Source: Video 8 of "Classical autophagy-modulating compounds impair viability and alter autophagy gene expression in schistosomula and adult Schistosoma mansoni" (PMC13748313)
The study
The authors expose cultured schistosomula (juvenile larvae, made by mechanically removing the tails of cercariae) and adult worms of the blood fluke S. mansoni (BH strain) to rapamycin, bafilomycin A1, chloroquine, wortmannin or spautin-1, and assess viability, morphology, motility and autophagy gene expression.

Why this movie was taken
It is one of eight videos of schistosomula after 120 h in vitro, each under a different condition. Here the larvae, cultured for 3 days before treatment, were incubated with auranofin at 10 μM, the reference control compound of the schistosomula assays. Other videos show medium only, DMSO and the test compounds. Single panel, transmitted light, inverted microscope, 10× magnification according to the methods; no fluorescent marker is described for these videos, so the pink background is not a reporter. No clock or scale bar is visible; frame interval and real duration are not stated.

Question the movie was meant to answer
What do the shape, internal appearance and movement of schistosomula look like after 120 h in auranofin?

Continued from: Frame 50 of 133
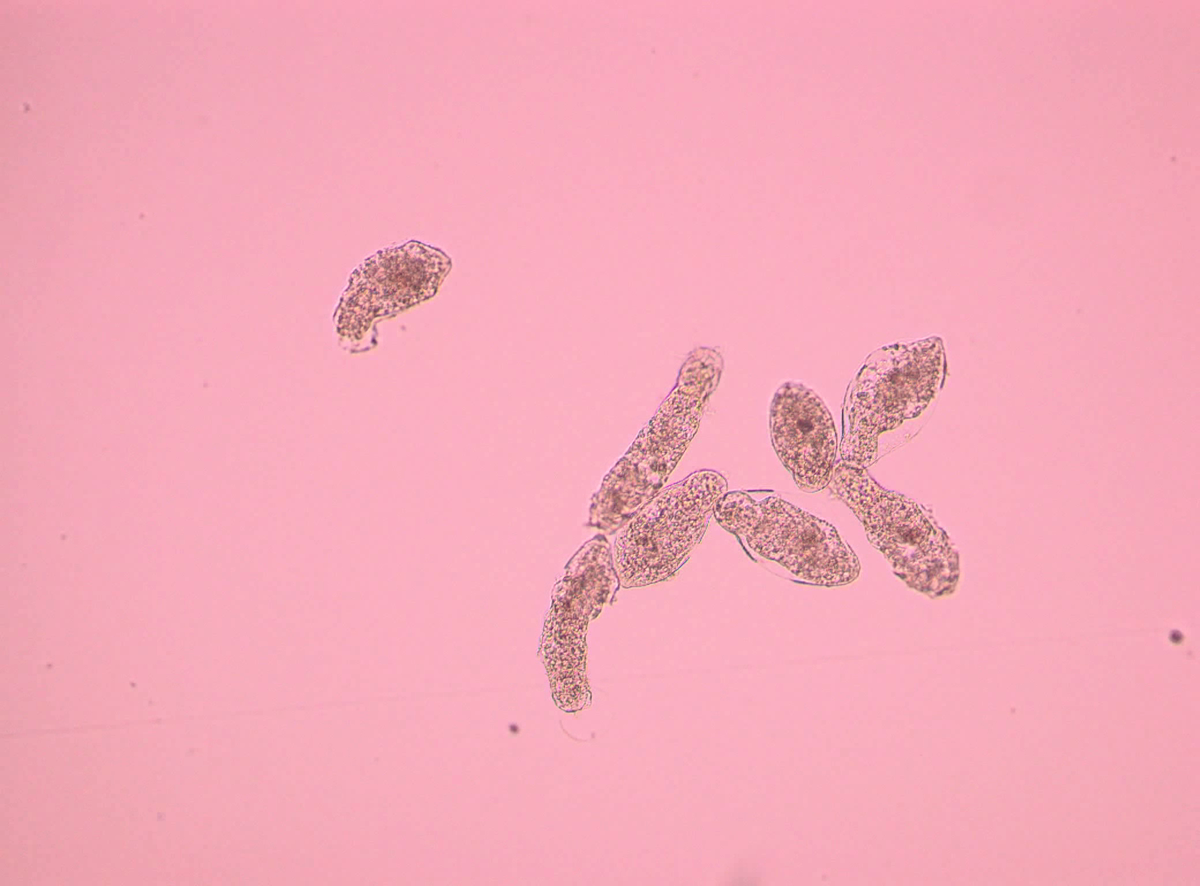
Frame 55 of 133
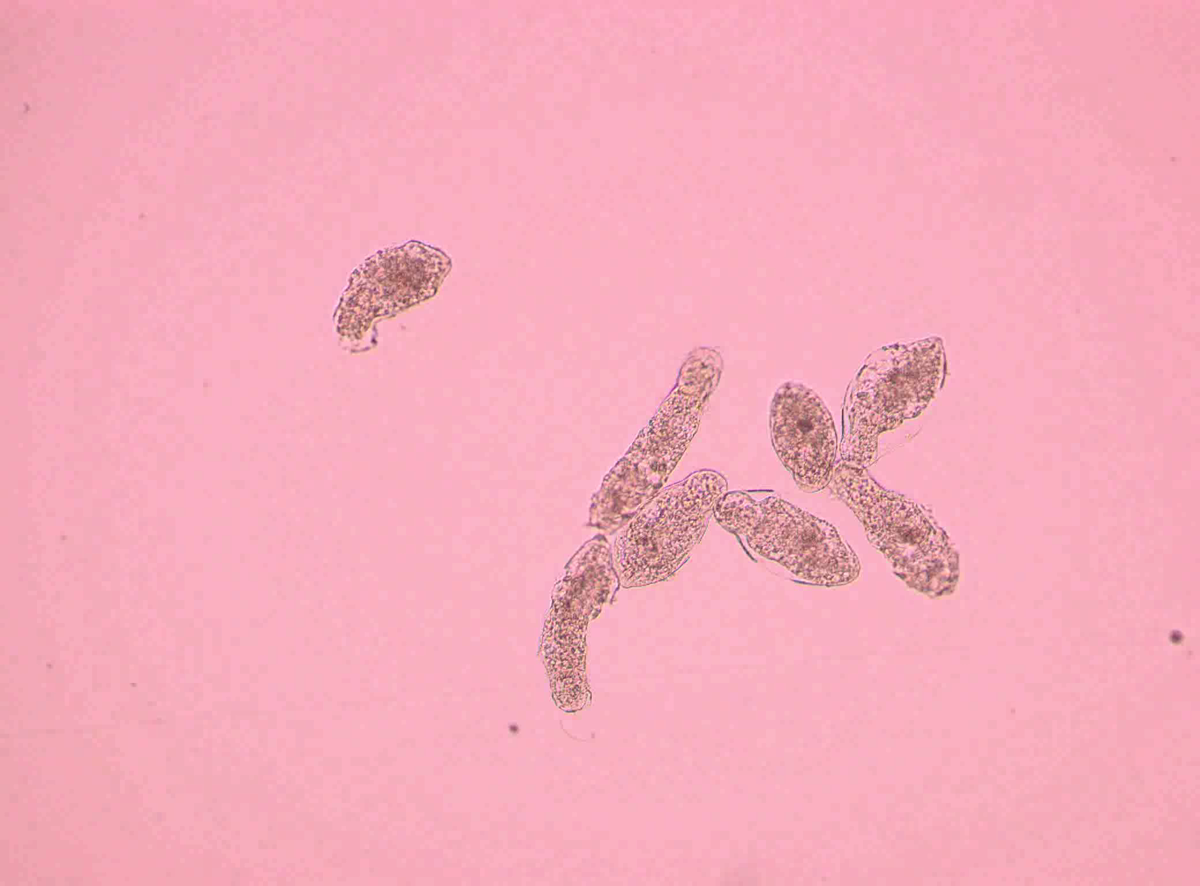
The schistosomula show no muscle activity over these five frames: all eight keep their length, bends and contacts, and the dark internal masses stay in place. This extends the evidence for lost motility only slightly. The thin sheet beside the larva with the broadest envelope looks fainter, but equally faint lines in the empty medium fade with it, so compression rather than membrane loss explains the change.

The bodies remain cohesive despite the surface damage, with granular tissue still confined within each outline. Probably the basal lamina and fibrous tissue around the muscle layers still hold the larvae together passively, which needs no living muscle. Intact overall shape is therefore not evidence of viability. Nor does stillness prove death: flame cells, the ciliated cells of the excretory system, could still be beating in a paralysed larva, and this magnification would probably not resolve them.

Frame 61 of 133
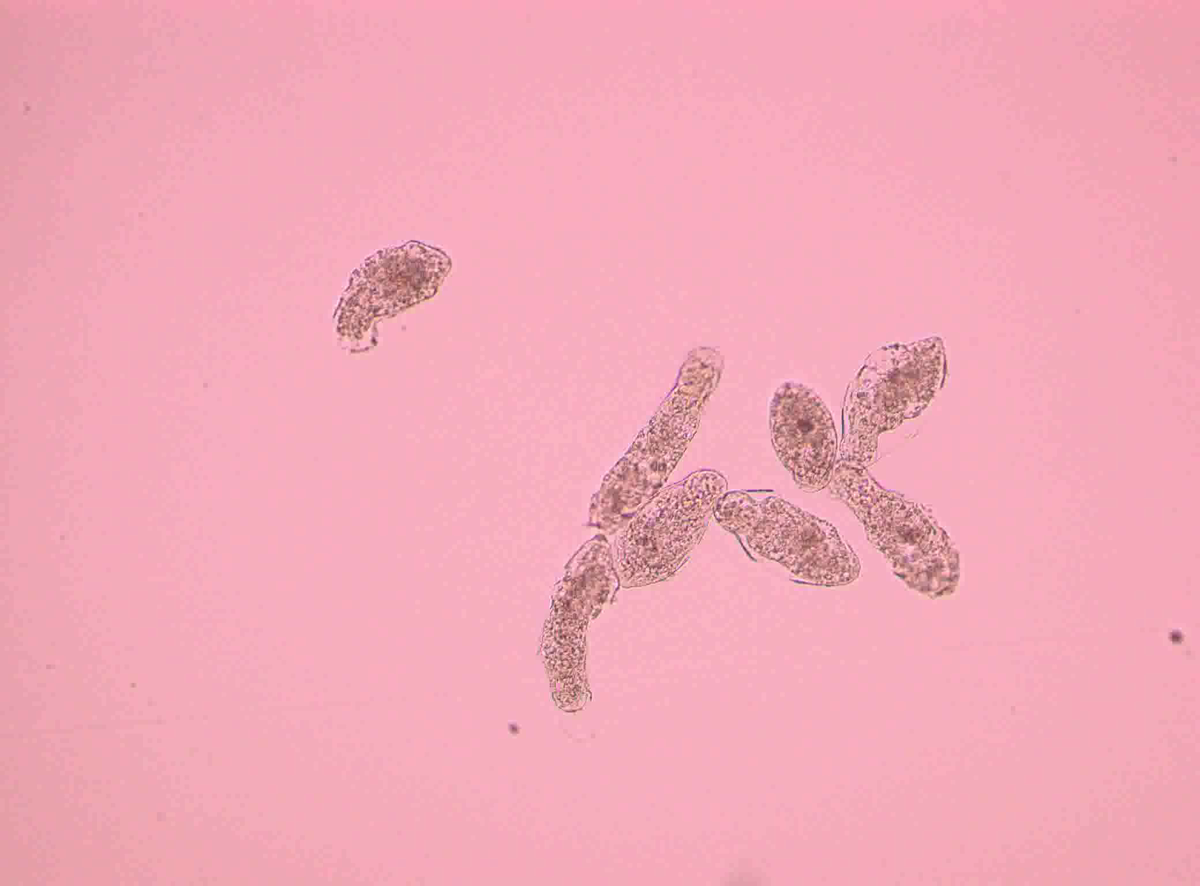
The schistosomula remain without visible muscle activity: all eight keep their length, bends and contacts, and the solitary larva's clear end pocket is unchanged. With nearly half the recording covered, lost motility remains the best reading, still without separating paralysis from death.

The tegument damage is equally static. In the larva at the middle of the cluster, thin, sharp-edged segments stand off the body along both flanks, one projecting past the body outline near its end. They neither fold back nor drift away. In sharper frames a faint line ran between the segments on the lower flank, so they are probably the high-contrast parts of a lifted surface sheet still anchored to the larva; adhering debris is possible but less likely.

That line has now almost disappeared, and the outline around the curved larva's free tip has faded to broken traces. Detail inside the bodies and the line in the empty medium weaken with them, so compression is hiding thin membranes here; neither a bleb collapsing nor a sheet being lost is needed to explain it.

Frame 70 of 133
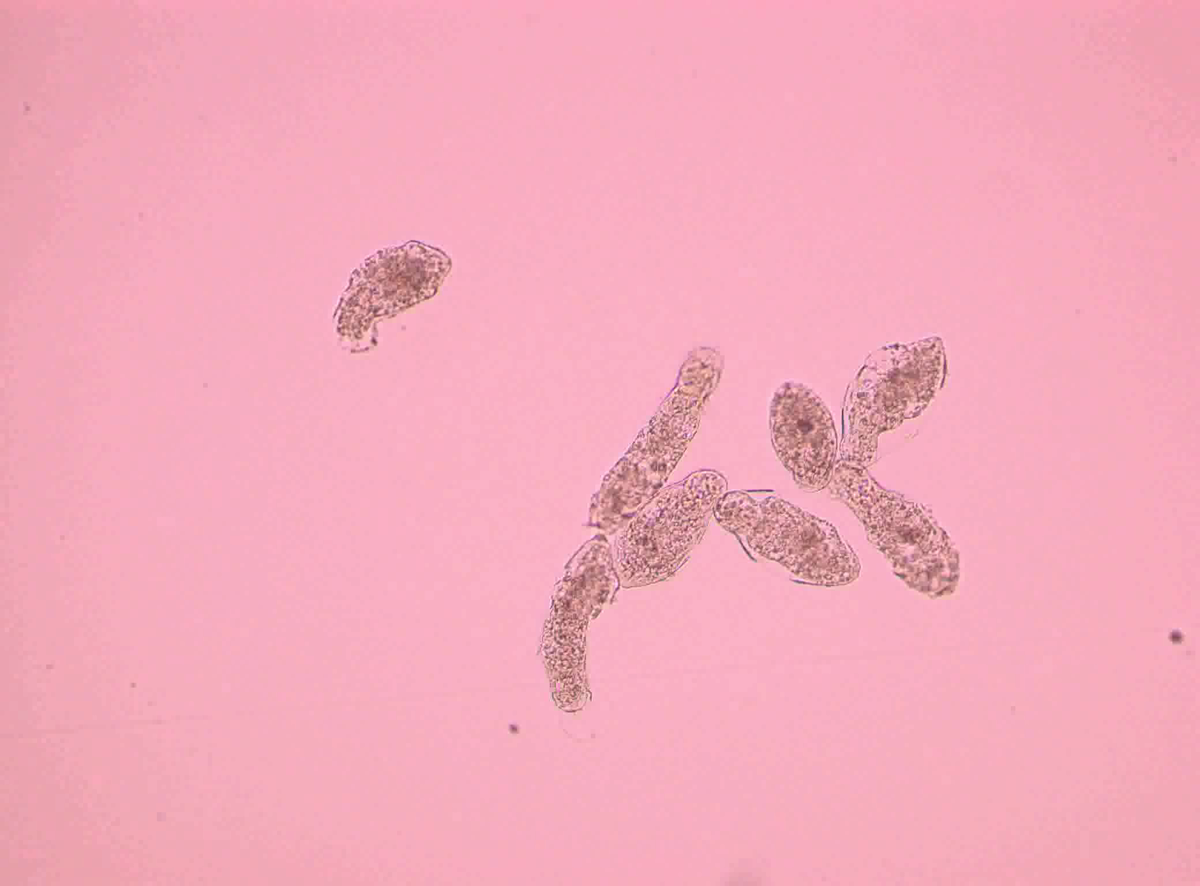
The schistosomula show no muscle activity, and no brief twitch and recovery is visible over this interval. All eight hold their length, bends and contacts. The stillness now covers just over half the recording, so lost motility remains the best reading, with paralysis and death still unseparated.

The interior adds a small point. In the solitary larva, the coarse granules and dark central mass keep the same arrangement, and none drift into the clear end pocket. The tissue has therefore probably not liquefied into a freely mixing fluid; the granules are more likely held within remaining cells or in coagulated, cross-linked material. Either could follow oxidative injury, and transmitted light cannot distinguish them. The dark mass could be collapsed gut or simply thicker, denser tissue.

The lifted surface layers and the faint arc at the curved larva's tip also stay in place, so tegument damage shows no visible progress.

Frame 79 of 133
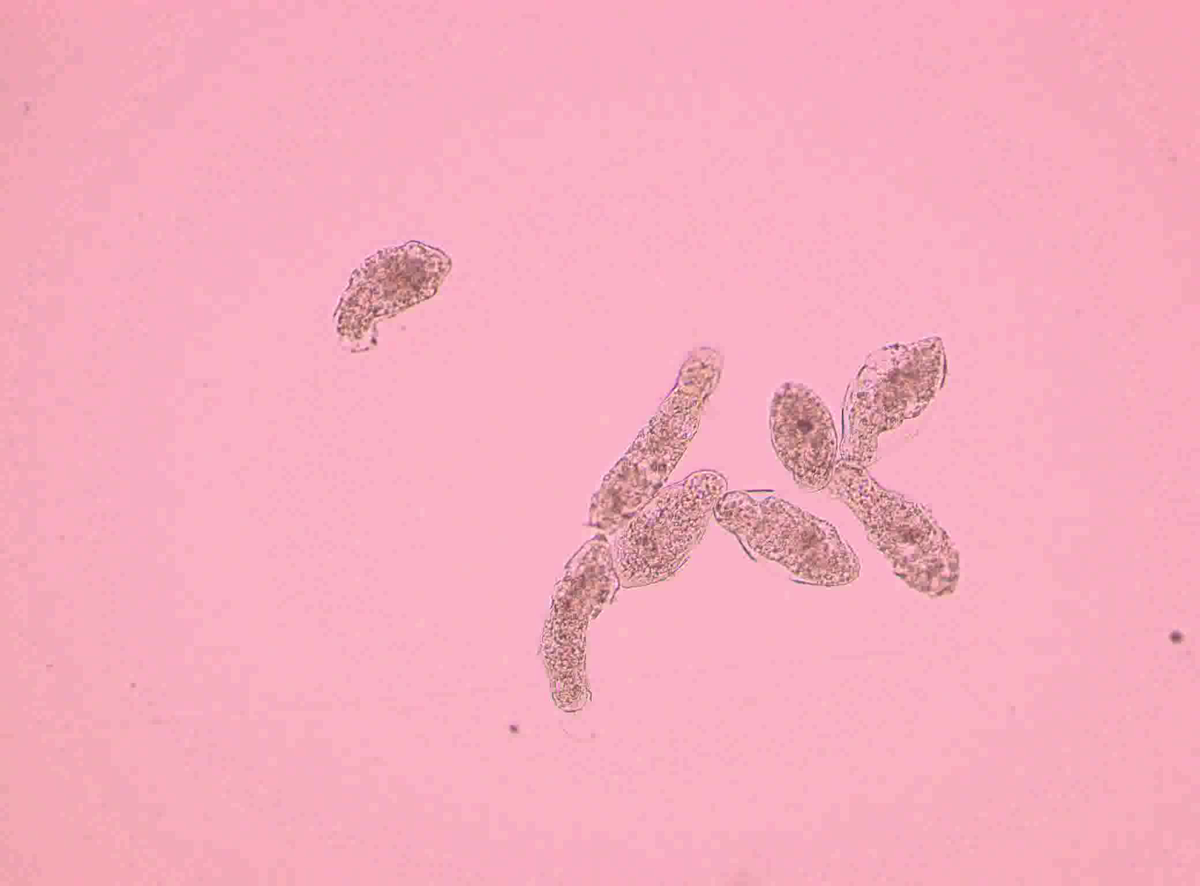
The schistosomula still show no muscle activity. All eight keep their length, bends and contacts, and the stillness now covers almost 60% of the recording. The larvae look slightly paler, but the empty medium brightens with them, so this reflects exposure or compression rather than tissue clearing.

The solitary larva keeps its granular interior, dark central mass and clear end pocket in the same arrangement, which again fits tissue held in place rather than freely mixing fluid. The lifted surface layers on its clustered neighbours are equally static.

Lost motility therefore remains the best reading. If auranofin has disabled thioredoxin glutathione reductase, lasting failure would be plausible: in crystals of the related S. japonicum enzyme, gold from the drug sits at three redox centres [PMC13138743], so recovery would probably be slow. Nothing here measures the enzyme, however. Separating paralysis from death would need a test such as exclusion of a membrane-impermeant dye. In other work that combined propidium iodide staining with microscopy, 10 μM auranofin had killed all schistosomula by 24 h [PMC2910722], so death is the more likely state here, although these larvae were not stained.

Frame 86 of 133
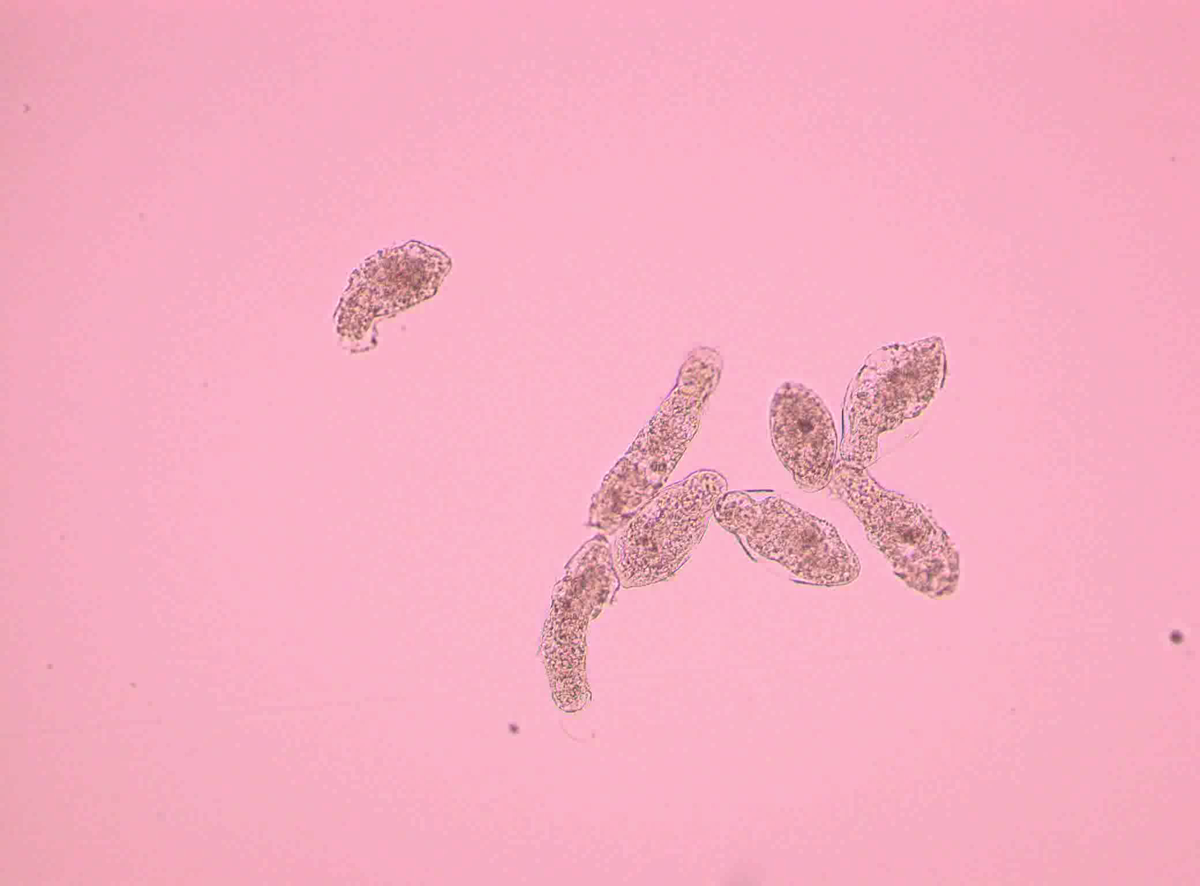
The schistosomula show no muscle activity over these seven frames. All eight keep their length, bends and contacts, and their granular interiors and dark masses do not shift. The stillness now spans nearly two thirds of the recording, so lost motility remains the best reading, with paralysis and death still unseparated.

The surface damage is equally static. Beside the larva with the broadest envelope, the thin sheet that had looked fainter is visible again in its earlier place, now as fine lines crossing the clear space on the concave side. That supports compression, not membrane loss, as the reason for its fading, and suggests a creased film of lifted surface membrane, although adhering strands would look similar. A small speck close to the solitary larva also holds its position, so nothing there suggests outflow from its damaged end or stirring by the body wall. If the speck is stuck to the dish, however, it could not report either.

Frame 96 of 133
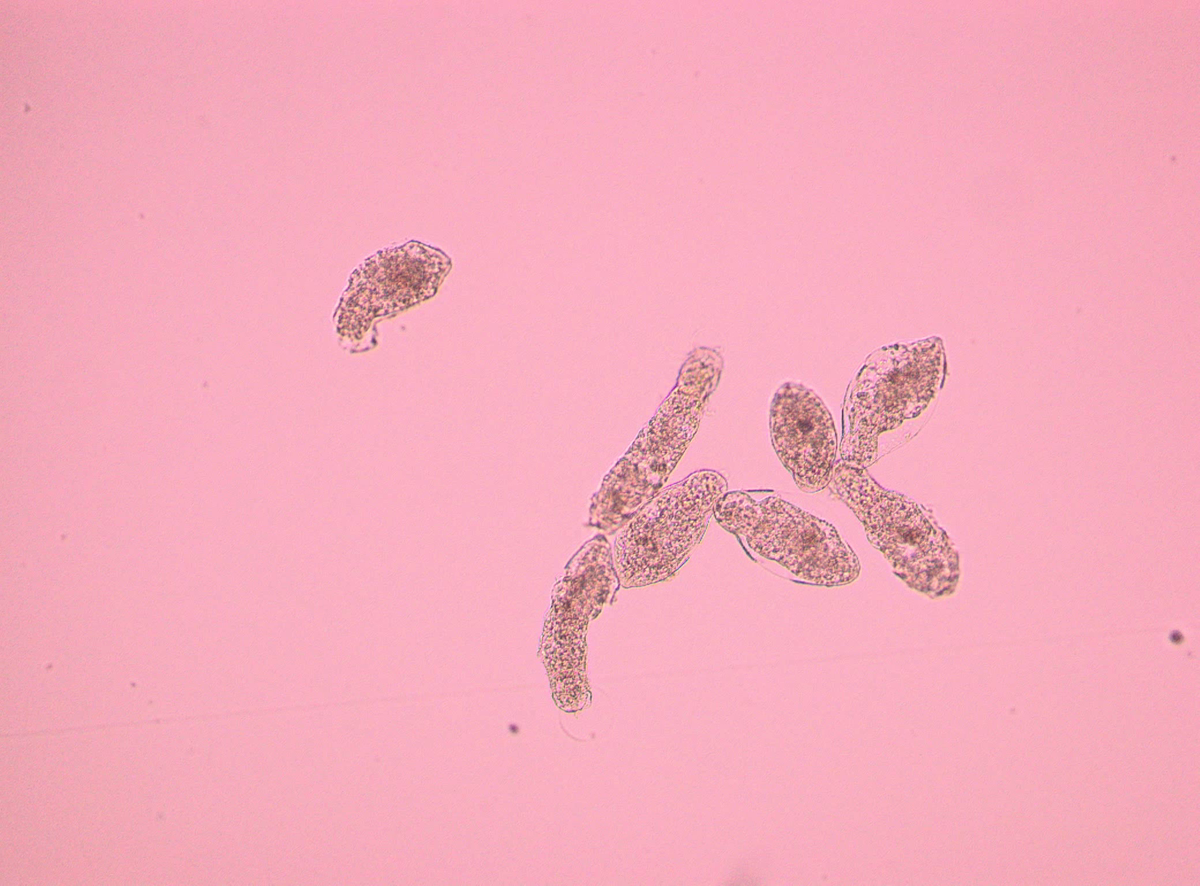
The schistosomula show no muscle activity: all eight keep their length, bends and contacts, and the stillness now covers more than 70% of the recording. Lost motility remains the best reading, with paralysis and death unseparated.

The surface damage is seen more completely than in the last few frames, though it has not advanced. In the larva at the middle of the cluster, the faint line joining the sharp-edged segments along the lower flank is visible again, enclosing the same narrow clear space as early in the recording. This supports one lifted sheet with high-contrast parts over separate pieces of surface layer. The faint loop at the curved larva's tip and the creased film beside the larva with the broadest envelope also return in place, along with a faint line in the empty medium, so recovered image detail explains the change, not new blistering.

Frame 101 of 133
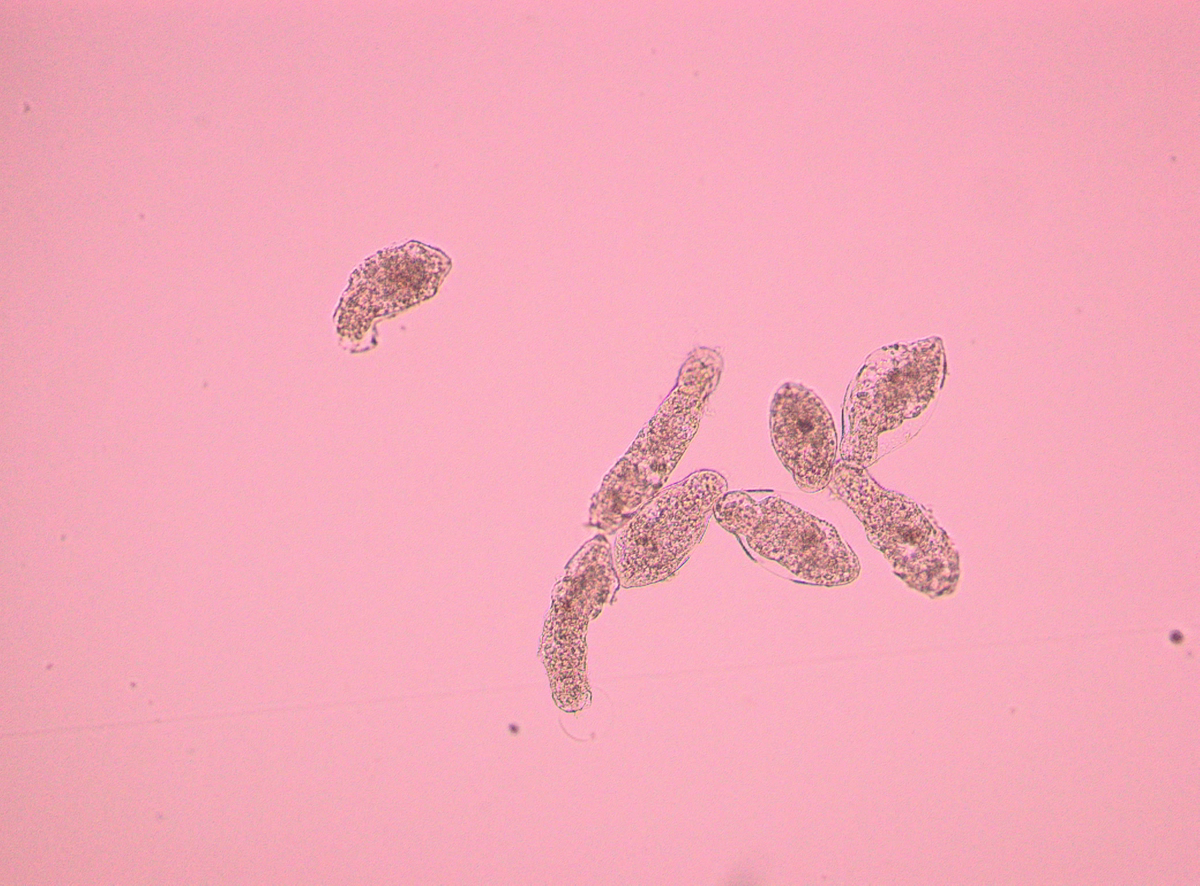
The schistosomula show no muscle activity over these five frames: all eight keep their length, bends and contacts, and each intervening frame shows the same postures, so no twitch was recorded, although one that began and reversed between two frames would be missed. The stillness now covers about three quarters of the recording. Lost motility remains the best reading, with paralysis and death unseparated.

The long larva shows how local the surface damage can be. One end forms a rounded cap set off by a slight waist, with fine wisps fringing it, while much of the flank has a closer-fitting outline. The wisps are probably frayed surface membrane, though adhering debris is possible. The cap could be the anterior end, where the oral sucker lies, but no sucker opening is resolved. The waist neither deepens nor travels along the body, so it is a fixed shape here, not a contraction wave in the circular muscle.

